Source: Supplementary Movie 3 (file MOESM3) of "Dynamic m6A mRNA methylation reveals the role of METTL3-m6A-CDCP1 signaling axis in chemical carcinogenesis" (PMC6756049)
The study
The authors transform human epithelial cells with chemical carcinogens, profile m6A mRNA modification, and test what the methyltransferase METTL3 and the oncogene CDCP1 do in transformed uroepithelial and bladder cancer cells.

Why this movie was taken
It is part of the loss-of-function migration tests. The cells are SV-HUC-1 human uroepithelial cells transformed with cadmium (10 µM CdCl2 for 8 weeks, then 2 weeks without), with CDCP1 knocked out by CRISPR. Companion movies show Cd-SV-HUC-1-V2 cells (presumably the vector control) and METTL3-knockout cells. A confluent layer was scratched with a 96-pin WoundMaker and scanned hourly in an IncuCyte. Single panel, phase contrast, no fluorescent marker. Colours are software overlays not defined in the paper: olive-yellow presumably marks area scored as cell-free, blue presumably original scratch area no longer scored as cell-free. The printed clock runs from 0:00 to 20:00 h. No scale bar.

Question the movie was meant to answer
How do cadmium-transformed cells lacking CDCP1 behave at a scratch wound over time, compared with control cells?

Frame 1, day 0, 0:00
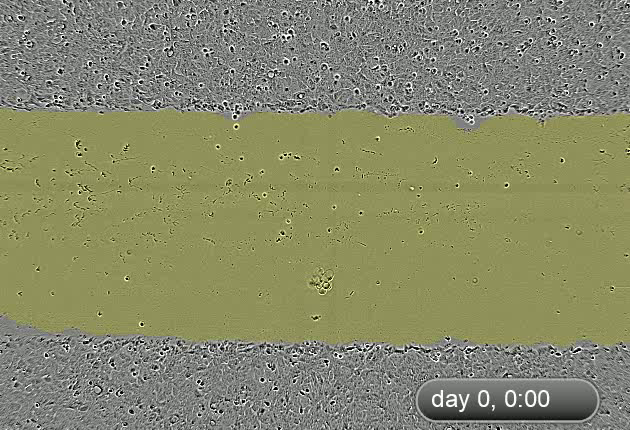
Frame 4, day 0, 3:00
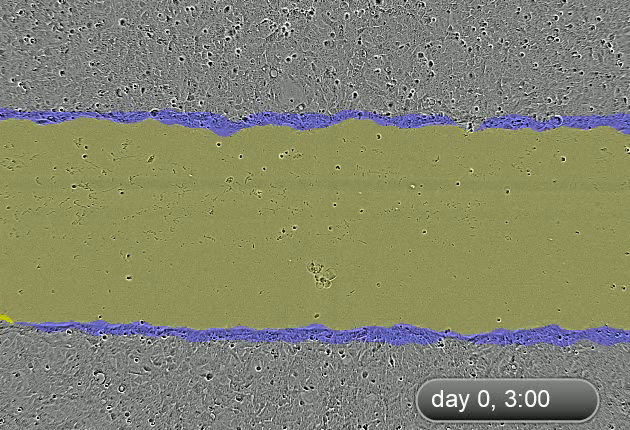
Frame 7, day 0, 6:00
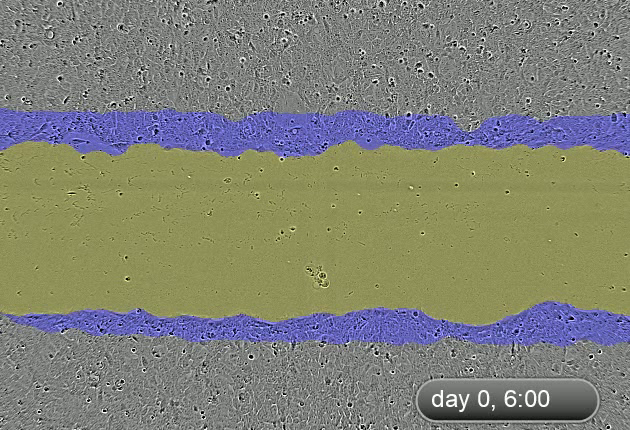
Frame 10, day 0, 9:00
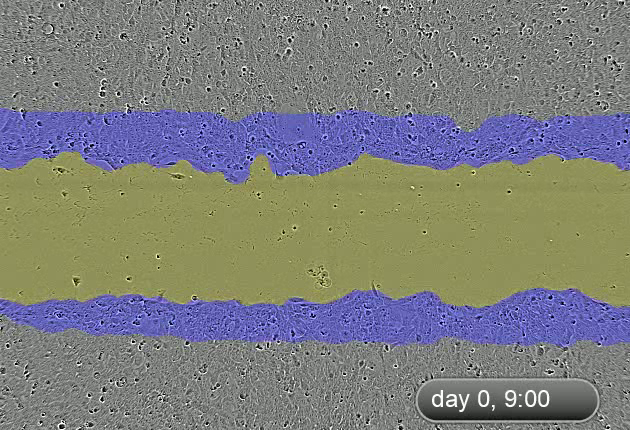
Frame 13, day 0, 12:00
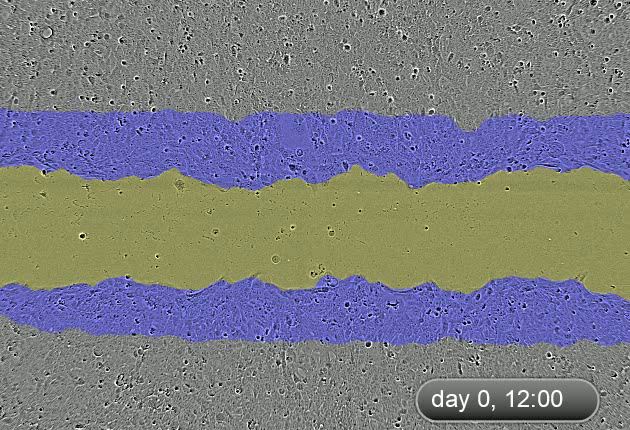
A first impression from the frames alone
The CDCP1-knockout deficit builds up mostly in the first six hours; later closure is nearly as fast as in control. By the summary's values, the knockout closes about 13% in 0:00-3:00 and 16% in 3:00-6:00, while the control closes about 22% and then 19%. From 6:00 to 18:00 the two are close, about 44% against 48%, and from 12:00 to 18:00 both gain about 19%. The knockout speeds up after 3:00 while the control already slows. Inference: CDCP1 loss may weaken initiation (edge recovery, Src-dependent protrusion after scratching, release of adhesion) more than steady migration. A single percentage at the end would hide this. Alternatives are greater scratch damage, different starting density, or a control that slows late because little gap remains. The comparison rests on one wound per genotype.

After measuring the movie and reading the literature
Cells without CDCP1 probably close wounds slower throughout
In one filmed wound and the paper's averaged curves, cells lacking CDCP1 take about 1.4 times as long as controls to reach most stages of closure, so the apparently early shortfall need not mean a fault in starting to move.

What cannot be settled comes first. There is one filmed wound per genotype, no barrier-removal wound, no density or division control and no staining, so cause is untested. The supplementary T24 picture could not be opened.

A sheet of cadmium-transformed urothelial cells lacking CDCP1 closes a scratch more slowly than its presumed vector control. The first reader saw that most of the shortfall is present by six hours and that later closure is almost normal, and inferred a fault in starting to move.

The numbers are right. From equal gaps, closure is 12.5 against 21.6% in 0-3 h, 16.0 against 19.1% in 3-6 h, and 44.2 against 48.1% in 6-18 h. Texture segmentation agrees in direction but leaves a larger late deficit. The averaged curve in Fig. 6D (stated n = 3) shows the same: 27 against 40% in 0-6 h, 19.6 against 20.3% in 12-18 h.

The inference is not supported. The control decelerates. A sheet slower by a constant factor reaches each stage later, so at a given hour it is compared with a control already further down its slowing curve, and equal late gains appear without recovery. A start-up fault predicts a lag that is set early and stays fixed. Here it grows from 1.0 h at 10% closure to 5.7 h at 75%. A single stretch of control time (1.40-1.45) fits 3 of 3 CDCP1-knockout data sets, one movie and two averaged curves, to 0.5-1.1 percentage points; pure delay misses by 6.5-7.5 in the two where it was tried. The reader's model, fitted directly, wants a slow phase of 8.5-9 h rather than six. Where the control is nearly linear (Fig. 7F), the ratio is 0.72, 0.73, 0.78 and 0.61 in successive three-hour windows. Added CDCP1 has little effect at 2 h.

Several results go the other way. In the movie a 0.4 h delay improves the fit, and the 0-3 h ratio, 0.58, lies below later ones. In Fig. 6D the early-only model is only slightly worse (0.90 against 0.70). KO-METTL3 slows with half its gap open and fits a constant clock-time ratio, so stage matching is an assumption. I therefore hold the constant-slowing reading at 70%. Debris in the filmed gap may account for the extra lag; that is inference.

The curve is plotted in Fig. 6D without comment. Slower migration of CDCP1-knockout urothelial lines is known (PMC9807563), as is decelerating closure (PMC7991799). Real numbers, probably with an ordinary explanation.

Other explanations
1. Start-up defect as the main cause (the reader's inference). For: 0-3 h ratio 0.58, acceleration after 3 h, equal 12-18 h rates, better fit with 0.4 h delay. Against: the averaged curve needs 0-0.1 h delay, lag grows to 5.7 h, fitted early-only phase lasts 8.5-9 h, Fig. 7F shows none. 15%.
2. Scratch damage, debris or first-frame segmentation in this well. For: residue and a debris clump, yellow patches in frame 2, raised lower-left corner, cleaner V2 gap. Against: both fronts slow, texture segmentation agrees, and Fig. 6D shows the overall deficit. Could explain the extra lag (inference); 10% as main cause.
3. Control slows because little gap remains. One possible source of the deceleration assumed above. V2 fronts first merge locally by 18 h, too late to make the 12-18 h rates equal alone.
4. Density or proliferation. Not measured in the movies; MTS curves lie together at 24 h and differ modestly later (Fig. 6C). 5%.

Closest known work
PMC6756049 (source, passages opened): same experiment, Fig. 6D; no analysis by phase.
Nearest other paper, PMC9807563 (passages opened): CRISPR CDCP1 knockout in SCaBER, T24 and TCCSUP urothelial cancer lines reduces migration and MAPK/ERK activity; reported as fold change, no time course in the passages read.
PMC8867115 (passages opened): CDCP1 knockdown blocks HGF-induced lamellipodia and Boyden migration in MDA-MB-231; a protrusion mechanism, no wound time course in the passages read.
PMC7991799 (passages opened): scratch closure is non-linear and decelerates in several lines; advises fitting 5-11 h. Not about CDCP1.
PMC4974783 (only reference lines returned) and PMC12530134 (no match for scratch or wound) gave no test. PMC9980759 seen in search only.
Left as new: only the re-expression of a plotted curve as a time stretch.

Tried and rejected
Models: pure delay, constant clock-time ratio, early-only at clock time, and early-only at matched stage (RMSE 3.2 movie, 3.9 Fig. 6D), all worse than stretch for KO-CDCP1. Not cleanly rejected: early-only at clock time in Fig. 6D (0.90 vs 0.70), and stretch plus delay, which is better in the movie. KO-METTL3 prefers the constant clock-time ratio, so the fits can separate shapes. Points in a closure curve are correlated, so AIC is only a guide. Figure values were read by hand from low-resolution panels; Fig. 6D ratio at 10% closure is 1.28, below the later 1.45-1.53, opposite to an early excess. Fig. 7F after 12 h (2.64 in favour of KO) reflects control saturation and was not used for rates. Overlay artefact as the whole cause: rejected by texture segmentation, though that method underestimates V2's narrow gap late. Drift: mid-gap shifts about 2 px or less in the Cd movies and largely cancelling between fronts; 3-6 px in the SV-HUC-1 movies; bottom-region correlation unreliable and ignored. V2 after 19:00 excluded: overlay drops its last 19 px to zero in one hour. The second 20:00 frame was dropped. Density and division not counted.

